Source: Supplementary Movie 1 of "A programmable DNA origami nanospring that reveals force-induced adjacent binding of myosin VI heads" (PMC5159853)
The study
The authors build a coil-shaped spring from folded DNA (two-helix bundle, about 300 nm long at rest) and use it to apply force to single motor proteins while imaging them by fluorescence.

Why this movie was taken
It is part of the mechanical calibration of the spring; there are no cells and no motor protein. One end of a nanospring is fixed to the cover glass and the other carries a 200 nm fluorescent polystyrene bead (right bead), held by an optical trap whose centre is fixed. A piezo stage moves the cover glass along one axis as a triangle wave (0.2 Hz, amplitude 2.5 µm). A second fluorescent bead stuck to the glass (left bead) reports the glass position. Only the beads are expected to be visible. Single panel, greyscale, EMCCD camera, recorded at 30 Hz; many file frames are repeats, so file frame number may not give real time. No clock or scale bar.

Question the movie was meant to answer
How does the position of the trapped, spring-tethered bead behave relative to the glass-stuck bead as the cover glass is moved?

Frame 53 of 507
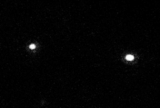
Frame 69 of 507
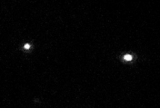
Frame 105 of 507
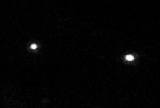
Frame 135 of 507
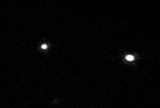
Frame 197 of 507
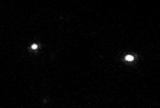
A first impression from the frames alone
The tether lengthens against a nearly fixed limit that is the same in cycles 1 and 3. Seen: near the left turns the separation between the two beads almost stops growing while both keep moving. It is practically the same at frames 69 and 73, and again at frame 376, although the glass is still travelling. Inference: the coil is close to its full drawn-out length and tension rises with little further extension. If 2.5 µm is the full travel, and the anchor passes beneath the bead midway between the two loading positions, the limit is roughly 1 µm from the trap axis. Established knowledge: a two-helix bundle folded from a common 7-8 kb scaffold would have a contour length of a little over 1 µm, so a limit near 1 µm is plausible. The scaffold length is not given here. If 2.5 µm were a half-travel, the limit would be about 2 µm, too long for such a bundle, which supports the full-travel reading.

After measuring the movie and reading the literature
DNA spring pulled almost to its full length
At all three left-hand turns the coiled DNA spring, about 1 µm long by then, hardly lengthens further and drags its bead along with the glass; the authors already plotted this stretching behaviour.

When the cover glass carries the anchor far to the left, the DNA spring nearly stops lengthening and drags its bead out of the trap. This happens in 3 of 3 left turns of one tether. The movie alone cannot prove a finite length, because trap stiffness at large displacement is unknown and a limitless exponential spring with a softening trap fits better. The contour-length explanation leans on the paper.

While the tether is slack, 0.98 of glass motion appears as bead separation; at the turns 0.17, 0.05 and 0.21 does, from three or four sampled frames each. Centroids give the same picture, so saturation is not responsible. Maximum separations are 101.27, 101.09 and 101.28 px. Thus cycle 2, unlisted by the first reader, agrees within about 20 nm, although it was pulled hardest and reached slightly less. The reader's 'practically the same at 69 and 73' is too strong: separation grew 36 nm for 180 nm of glass motion.

Tether stiffening itself is secure. It is visible below 120-150 nm of bead displacement, and a Hookean tether fits badly with a linear or a softened trap. Per-cycle chain fits give 1150, 1169 and 1175 nm, a model-dependent projected length. Right turns never load the tether enough to test the plateau on the other side.

Only about one frame in five is distinct around the left turns, but file frame number tracks real time. Coarse sampling means reversibility is not established here: stretch and relax branches differ by up to 0.93 px at low load with inconsistent sign, and by 0.09-0.16 px at 200 nm with relax longer in all three cycles.

The paper already contains the finding. It states a 7,308-nucleotide scaffold and contour length of 1.1 µm. Figure 1c plots this assay, confirming about 2.5 µm as full travel, and Figure 1d shows force climbing steeply near 1,000 nm. Supplementary Figure 3 shows stretch and relax together and rate independence. The nearest other papers opened are straight two-helix beams of ~1.2 µm and a later non-linear nanospring. Nothing in the finding is new.

One untested point remains: trap weakening at 330-390 nm may steepen the very top of this curve. Fits favour it mildly, with 12 points above 120 nm and no calibration. Interest is low.

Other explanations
1) Trap softening at 330-390 nm adding to the flattening. For: softened traps improve every pairing tested (chain 16,856 to 14,169; exponential 21,938 to 12,032), and separation is flat from f221 to f226 (101.09 to 101.08 px) while the bead moves 1.15 px. Against: the waist was set by hand, there are 12 points above 120 nm, and no independent trap calibration. Contributor ~45%; sole cause <3%, as Hookean plus softened trap fits badly.
2) Stiffening spring without a true limit: not excluded by the movie; made unlikely by the paper's DNA length. ~10%.
3) Snagging of bead or tether on glass: repeatability in 3 of 3 turns speaks against it, but stretch/relax differences at 50-100 nm are not negligible (see tried_and_rejected). ~3%.
4) Repeated frames faking a plateau: rejected; distinct frames show both beads moving.
5) Saturation bias: rejected; fit-centroid differences are at most 0.13 px and the slopes persist with centroids.

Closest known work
PMC5159853 (source; opened, passages and figures): same assay, plotted and quantified. Nothing is left as new in the finding.
PMC7708044 (opened, passages): two-helix origami beams ~1.2 µm long from a 7,249-nt scaffold, flow-stretched above 15 pN. Same length scale; straight beams and enthalpic regime.
PMC13016605 (opened, passages): later nanospring, non-linear, calibrated by acoustic force spectroscopy and fitted with an exponential. Same kind of behaviour; different spring and method.
PMC10575982 (listing only, not opened): force-switched origami nanospring; different question.

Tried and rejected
Rejected: repeated frames, saturation, slow drift and a Hookean tether as explanations.

Results against or qualifying my reading: (a) softened-trap and exponential models beat the finite chain with linear trap; (b) cycle 2 has the largest pull but a slightly shorter maximum; (c) stretch and relax separations differ by 0.09-0.16 px at 200 nm, relax longer in 3 of 3 cycles, and by up to 0.40 px at 100 nm and 0.93 px at 50 nm with inconsistent sign. Interpolation between ~6 Hz samples may explain (c); reversibility at the left turns is not established by this movie. (d) Mean fit residuals on loaded frames are negative on both branches (-12.7, -7.6 nm), so the chain model misses some shape. 

Drift: slack position moved -0.69 px in x (removed) and ~1.1 px in y relative to the glass (not included in extension). The faint third spot was not tracked.

